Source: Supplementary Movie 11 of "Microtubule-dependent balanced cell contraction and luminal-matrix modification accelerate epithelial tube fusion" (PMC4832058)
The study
The authors film living Drosophila embryos in which tracheal branches migrate and join. A tip cell of each branch, the fusion cell, meets a partner fusion cell. They test what the cytoskeleton, adhesion and secretion do in this process.

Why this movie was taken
It examines microtubules in tracheal cells when Katanin p60 (Kat60), the catalytic subunit of a microtubule-severing factor, is expressed. Left: control. Right: Kat60 driven by the trachea-specific btl-Gal4. The grey signal is a fluorescent tau microtubule marker (tau-RFP in the caption and figure legend; the main text says GFP-tau). Labels in the first frame: FC, fusion cell (yellow ovals); TC, terminal cell; SC, stalk cell. The printed clock runs from 00:00 to 08:10, apparently min:s; the related figure used 10-s intervals. The scale bar has no printed value (10 µm in the related figure).

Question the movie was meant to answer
How are microtubules arranged in the fusion cell, and how does the arrangement behave over time, in control and Kat60-expressing trachea?

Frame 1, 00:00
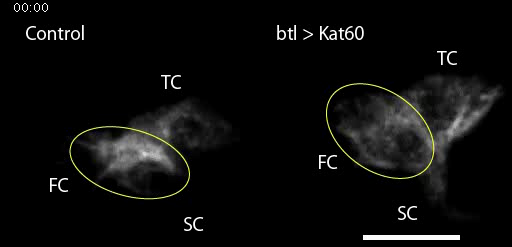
Each tracheal branch tip carries a fusion cell, which leads toward a partner from the neighbouring branch; a terminal cell sits beside it and stalk cells trail behind, forming the tube. From other work, the paired fusion cells adhere, build a cytoskeletal track across themselves, and use directed secretion and membrane fusion to join two lumens into one. Microtubules probably supply tracks for that traffic, so the experiment expresses Kat60, which cuts the lattice, throughout the trachea and asks what array remains.

In the control fusion cell, microtubules are already gathered into a polarised array: tau is densest in a thick band deep in the cell, arching over a dark, signal-poor region that is probably the nucleus, while thinner extensions splay toward the end facing away from the terminal cell, presumably the leading side. The control terminal cell carries much weaker signal around its own dark centre.

In the Kat60 fusion cell, tau forms a dimmer, patchy meshwork around dark areas, with no comparable dominant band, as expected if long bundles are severed. Severing looks incomplete or uneven, because the neighbouring terminal cell keeps a bright streak along one side. Expression level and focal plane could also contribute, and one frame cannot show dynamics.

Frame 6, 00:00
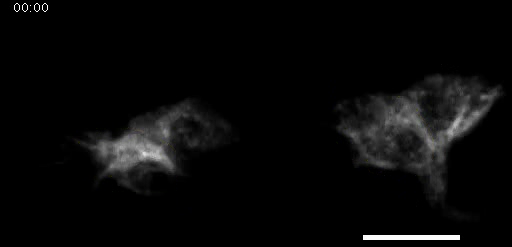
No time has passed, since the clock still reads 00:00 and neither cell group has moved or remodelled. With the ovals gone, though, the arrays can be read at the cell edges.

The control fusion cell sends its microtubules further forward than the outline suggested: fine tau-positive spikes taper from the leading end, one past the former oval, while the dense band stays deep in the cell. Microtubules entering thin protrusions would fit tracks reaching from the cell body toward the contact site, though no partner or cargo is visible here.

The Kat60 cells keep more linear microtubule structure than I credited: a tau streak, partly hidden by the oval, runs along the fusion cell–terminal cell border and meets the terminal cell's bright streak where both join the stalk. It could belong to either cell. Kat60 has therefore probably thinned or disorganised the fusion cell's array rather than abolished it, with surviving bundles mainly near cell edges.

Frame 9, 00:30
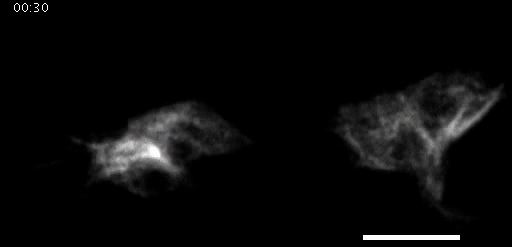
The control fusion cell's microtubules now read as several bundles converging on one focus, rather than the single thick band I described. By 00:20 the diffuse tau signal resolves into streaks running toward the leading end and meeting at a compact spot deep in the cell, next to the terminal cell; by 00:30 that spot is clearly the brightest. In tracheal terminal cells, centrosomes on the apical side act as organising centres that send bundles toward the growing edge (PMC7661041), so the focus may be a comparable site with bundles radiating forward as tracks. The convergence is the biological event. The jump in brightness at 00:30 is not evidence of gathering, because the whole control cell group brightens about 1.4-fold in one 10-second step, the terminal cell at least as much, so focus or gain changed. One thin upper leading process persists, and the lower spike is fainter by 00:30.

The Kat60 fusion cell rearranges its faint mesh without forming a comparable focus. The border streak and the terminal cell's bundles remain visible, the latter now clearly two strands, so severing leaves some long arrays in place.

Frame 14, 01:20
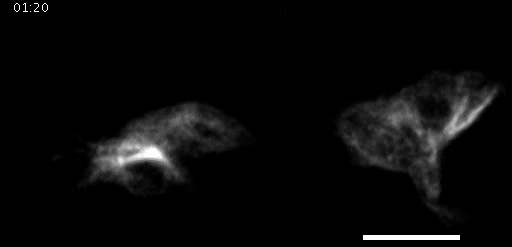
The control fusion cell consolidates its microtubules into one thick bundle anchored at the bright focus. The focus holds throughout, and from about 01:00 tau extends from it toward the leading side as a sharp arc hugging the probable nucleus. The 00:00 band and the later focus are therefore probably parts of one array. Sliding, bundling or growth could assemble the arc, though tau cannot show polarity; the terminal cell keeps a steady signal while the arc brightens by about a quarter, so a focal shift alone explains it poorly.

At the leading end, processes turn over faster: the upper spike fades while a lower one lengthens until about 01:00, then weakens. The cell seems to keep a stable core while its tips explore.

The Kat60 fusion cell still builds no such core. Its mesh keeps reshuffling, and the border streak becomes shorter and patchier by 01:20, while a thin streak along the lower edge persists. The brightest part of its mesh is a diffuse patch on the terminal-cell side, much weaker relative to its own mesh than the control focus is to the control array. The terminal cell's two strands persist, perhaps because they are better protected from severing.

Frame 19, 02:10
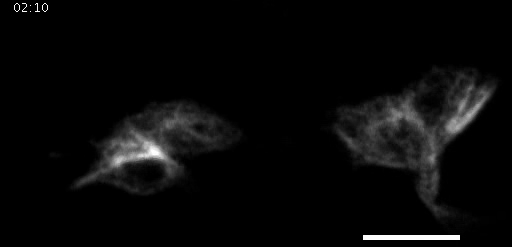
The control fusion cell now extends its microtubule core into one leading process. From 01:30 the lower process, which had weakened, fills with tau again, and by 02:10 it runs as a straight, tapering bundle nearly continuous with the arc over the probable nucleus. Its tau signal about doubles while the terminal cell dims slightly, so this is real filling, perhaps by microtubule growth or sliding. It makes a plausible track from the deep focus to the cell tip, and shows that not every exploring process is lost.

The focus stays in place. It dims after 01:50, but the terminal cell dims in proportion, so this gives no sign that microtubules leave the focus. What does change is the arrangement: by 02:10 a second bundle rises from the focus beside the terminal cell, and a thin tau cage outlines the probable nucleus.

The Kat60 fusion cell still forms no dominant core. Short streaks gather on its terminal-cell side around 01:40-02:00, then its mesh loosely rings a dark central area by 02:10. This patch lies on the same side as the control focus but stays diffuse, and it could partly belong to the terminal cell. The terminal cell's own strands persist.

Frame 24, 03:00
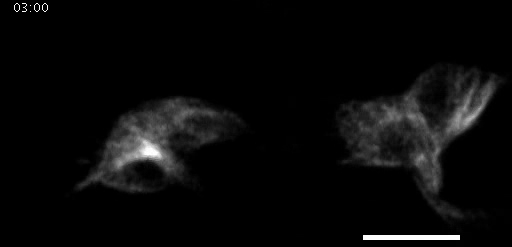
The control fusion cell keeps its microtubules organised around the same deep focus while the bundles leaving it are remodelled. At 02:20 two bundles still diverge from the focus; they blur into a broader tau haze by 02:30, and from 02:50 a rear arm on the far side of the probable nucleus becomes visible. An anchored, probably nucleating or bundling site with exchangeable arms would behave this way. The brightening at 02:50 is not a biological recovery, because the whole control cell group brightens about 1.4-fold in that one step; part of the rear arm's appearance may come from the same change of focus or gain. The leading process keeps its reach but carries less tau by 03:00, so the core-to-tip track varies in how full it is.

The Kat60 fusion cell loses its leading-edge streak by 02:30, and its mesh stays patchy and unfocused, still densest beside the terminal cell. A short tau spike extends from its lower edge by 03:00, so some microtubules still reach protrusions. The neighbouring terminal cell's bundles fan into several strands, showing that long parallel arrays survive Kat60 expression there; a cell-type difference in sensitivity is possible but untested here.

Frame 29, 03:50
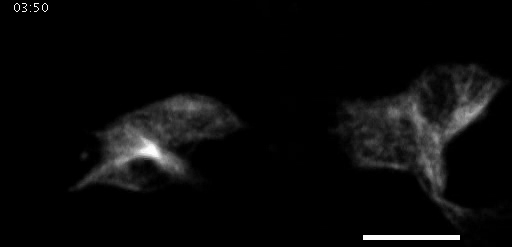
The control fusion cell holds its microtubule focus in place while rebuilding arms on both sides of it. Between 03:10 and 03:30 tau spreads from the focus into a shallow arch over the probable nucleus, with one arm toward the leading process and a stronger one toward the rear. The rear arm brightens more than the rest of the cell group, so it is more than an imaging change. By 03:50 the focus is compact again, with a short extra bundle angled into the forward cell body. The leading process refills and its tip sits slightly further out, so its thinning at 03:00 was temporary, probably reversed by regrowth or sliding of microtubules from the focus. The control terminal cell now gathers tau too, into a bright patch along its outer edge from 03:10, so array building is not confined to the fusion cell.

The Kat60 fusion cell loses its lower spike within about 20 seconds, yet a thin streak persists along that edge; its interior becomes a finer, more even and slightly dimmer mesh, still without a focus. The terminal cell's bundles merge and then splay again, keeping their long parallel order. Behind them, the tau-filled process running back along the stalk side lengthens and shows two strands by 03:30.

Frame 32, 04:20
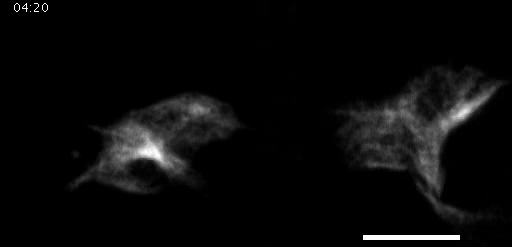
The control fusion cell redistributes its microtubules across the front of the cell while the deep focus stays anchored. From 04:00 the forward arm over the probable nucleus softens, and tau spreads as a fan of fine filaments into the forward cell body; the rear arm persists. An upper spike, short at 04:00, lengthens through 04:20, as the lower process carries less tau without retracting. The cell therefore probably supplies several protrusions from one organising site, by growth or sliding, rather than committing to a single track. The control terminal cell's tau patch shifts along its outer edge, away from the fusion cell.

In the Kat60 pair, the terminal cell gathers its splayed strands into one tight outer-edge bundle, brightening steadily through 04:20. Bundling or sliding could do this, with focus contributing. Long arrays there can thus still be assembled, not merely spared. The Kat60 fusion cell gains no focus: its border streak blurs, its lower-edge streak persists, and short, roughly parallel filaments appear inside, with a faint spike at its upper leading corner. Its remaining microtubules can still align locally and reach the front, but without a shared anchor.

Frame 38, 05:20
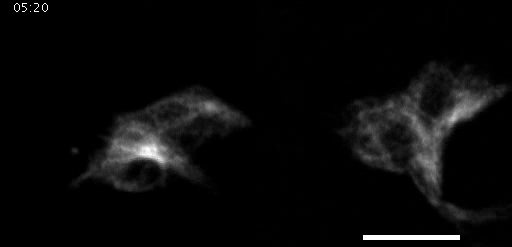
The Kat60 fusion cell swaps its short parallel filaments for a loose cage around a dark, probably nuclear, area. The straight filaments hold until about 05:00, and by 05:20 tau rings the dark area while the front looks rounder, with only faint spikes. Local alignment therefore lasts about a minute, as expected if severed microtubules lack a shared anchor; the thin lower-edge streak outlives it. The terminal cell's dark centre sharpens too, so a deeper focal plane probably contributes. Tau along the fusion cell–terminal cell border strengthens again from 04:50. The terminal cell's tight bundle broadens and dims after 05:00, so that gathering was reversible.

The control fusion cell keeps its focus throughout. Several bundles radiate from it into the forward cell body around 04:50–05:00, and a thin cage still outlines the probable nucleus. The upper spike is nearly gone by 04:50, while the lower process survives but weakens by 05:20, so the anchor again outlasts the protrusions it may supply. The control terminal cell's patch keeps moving along the outer edge and condenses into a compact spot by 05:00, so this cell too concentrates microtubules at one place, though that place travels.

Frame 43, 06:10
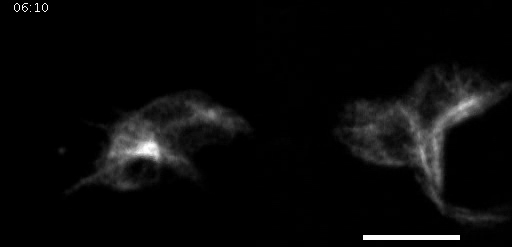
The Kat60 terminal cell reassembles long microtubule bundles while its fusion cell still fails to build an anchored array. Tau near the stalk, diffuse at 05:20, sorts into two strands by 06:10: one along the fusion cell–terminal cell border, whose owner remains unclear, and one along the terminal cell's outer edge, now nearly continuous with its bright bundle. Bundling or sliding is plausible, but the terminal cell's dark centre also blurs at 06:10, so focus probably contributes. The Kat60 fusion cell's cage breaks into a finer mesh by 05:50, its lower-edge streak persists, and by 06:10 a straight filament points forward in its front half, again without a shared focus.

The control fusion cell keeps its deep focus and reinforces its lower leading process. That process is faint at 05:30, refills by 05:40, and reaches further out by 06:00–06:10, about as far as its best earlier reach, while a thin upper spike returns. Repeated recovery of this process to a similar length fits a route that is refilled from the anchor, perhaps by microtubule growth or sliding, rather than one that grows steadily toward a partner.

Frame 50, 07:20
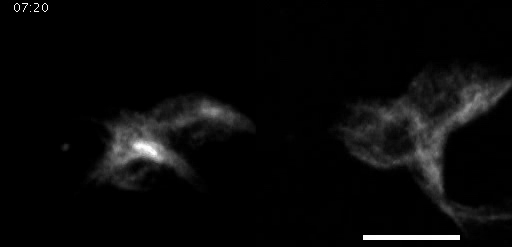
The Kat60 cells loosen their reassembled long bundles again. The fusion cell–terminal cell border strand is still sharp at 06:20, loosens by 06:30, and from 06:50 merges with the outer-edge strand into a broad mesh near the stalk. Tau near the stalk stays about as abundant, so the strands are rearranged there rather than lost. The terminal cell's own bundle is brightest around 06:30, then frays and dims through 07:20. Severing, unbundling or a focal shift could explain this. The Kat60 fusion cell's straight forward filament lasts only until about 06:30; it keeps a loose cage around its dark, probably nuclear, area, with faint front spikes and no focus.

The control fusion cell keeps its anchor while its protrusions switch. Filaments fan from the focus toward several upper spikes at 06:20–06:30, and the longest of these peaks near 07:10. Meanwhile the lower process shortens from about 06:40 and is nearly gone by 07:20, so even a repeatedly refilled route can be withdrawn. By 07:20 the focus has stretched into a short bar aligned with the rear arm, probably because microtubules slide or bundle there; the upper spikes are fading too.

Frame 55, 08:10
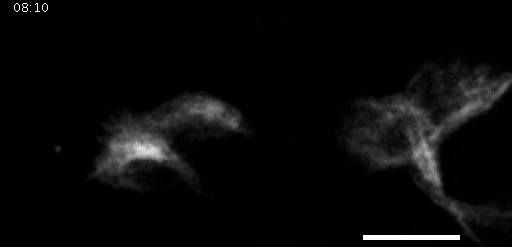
The control fusion cell spreads its microtubules forward from the anchor into a broad arch over the probable nucleus. The short bar of 07:20 broadens from 07:40, and by 08:10 tau runs from the focus into the lower leading corner while the rear arm persists, recalling the 00:00 band. Short upper spikes come and go. Over eight minutes, then, the arms exchange but the deep anchor stays, probably by regrowth, sliding or bundling around it. The control terminal cell ends with its tau in a bright outer-edge band.

The Kat60 cells rebuild a long bundle once more, mainly at the base near the stalk. Strands from the fusion cell–terminal cell border gather there from 07:40 and form a dense bundle by 08:10, while the terminal cell's outer-edge bundle sharpens separately but stays dimmer than at 06:30. This basal bundle could be a residual organising site, but its owner is unclear. The fusion cell's body keeps only a faint cage, and its lower-edge streak weakens. Since 00:00 its interior tau has fallen by roughly 40% while the base has about doubled, although the panel's total has hardly changed. Kat60 thus appears to deplete the forward array and leave it without a stable anchor, though a slow focal change could shift the balance and one cell pair cannot establish the cause.

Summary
Fusion cells lead tracheal branches and join lumens. In other work they form actin and microtubule tracks and use targeted exocytosis (PMC5028017), and microtubules probably carry that traffic.

The control fusion cell keeps a polarised array. A dense band at 00:00 resolves by 00:30 into a focus deep in the cell, beside the terminal cell and the probable nucleus. An arc anchors there by 01:20. The focus then stays in place, broadening or stretching at times, while its arms and leading processes exchange over tens of seconds. The lower process refills at 02:10, 03:50 and 05:40–06:10, each time to a similar length, then is nearly gone by 07:20. A broad arch re-forms by 08:10. From 03:10 the control terminal cell also gathers tau at its outer edge.

The Kat60 fusion cell keeps only a dim mesh that reshuffles into short streaks and perinuclear cages (05:20), with no stable forward focus. Its interior dims by roughly 40% while tau near the stalk about doubles. Long bundles persist in the neighbouring terminal cell and near the stalk, where they loosen by 07:20 and regather by 08:10. Whole-panel brightness steps in the control (00:30, 02:50, 03:10) are imaging changes, and focal shifts contribute elsewhere. No fusion event is visible.

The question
The movie answers partly. In the control fusion cell, microtubules form a dense array around a persistent deep focus, with bundles reaching forward and rearward (01:20, 03:50, 05:20, 08:10). The anchor lasts while arms and protrusions turn over. In the Kat60 fusion cell, tau shows a weaker, scattered mesh without that focus (01:20, 03:50, 05:20). Its densest part is a diffuse patch on the terminal-cell side, and filaments still align briefly (04:20, 06:10). Microtubules are thus disorganised and probably depleted, not absent. The bundle near the stalk at 08:10 is an exception whose owner is unclear. One cell group per condition, unknown expression levels and focal drift limit the comparison. Tau itself can shield microtubules from severing enzymes (PMC13128492), so the marker could soften the effect. Tau shows neither polarity nor growing ends, and no cargo or identified partner cell is visible.

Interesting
1. The Kat60 terminal cell keeps long parallel bundles (01:20, 08:10) while its fusion cell has a mesh. Terminal-cell microtubules may be better protected, for instance by acetylation or associated proteins, or Kat60 levels may differ. The contrast is clear here; its cause is a guess. Tagged Kat60 and acetylated-tubulin staining across many embryos would test it.

2. The control focus stays between the probable nucleus and the terminal-cell side while its arms exchange. The authors' companion tau movie labels a similar dense fusion-cell spot as a microtubule-organising centre, so that identity is likely here. Whether it is centrosomal, apical or simply a bundling site is open. Gamma-tubulin, an apical marker and EB1 comets would distinguish these.

3. The control terminal cell's tau patch slides along its outer edge, away from the fusion cell, by about 2–3 µm between 03:10 and 05:30 if the bar is 10 µm, then stays there. In other work, terminal-cell centrosomes send bundles toward the elongating edge (PMC7661041); a moving organiser or shifting bundles could both explain it. A centrosome marker would tell.

4. A small tau-positive object lies ahead of the control fusion cell from the start. It begins as a faint streak, comes closest as a dot around 04:00, backs away by 04:30, and then moves to and fro, ending far out (08:10). It is never seen detaching from this cell, so an out-of-plane process or part of a neighbour's tip is as likely as a fragment. Confidence in its origin is low. Membrane labelling with fast z-stacks, plus a differently coloured partner, would trace it.

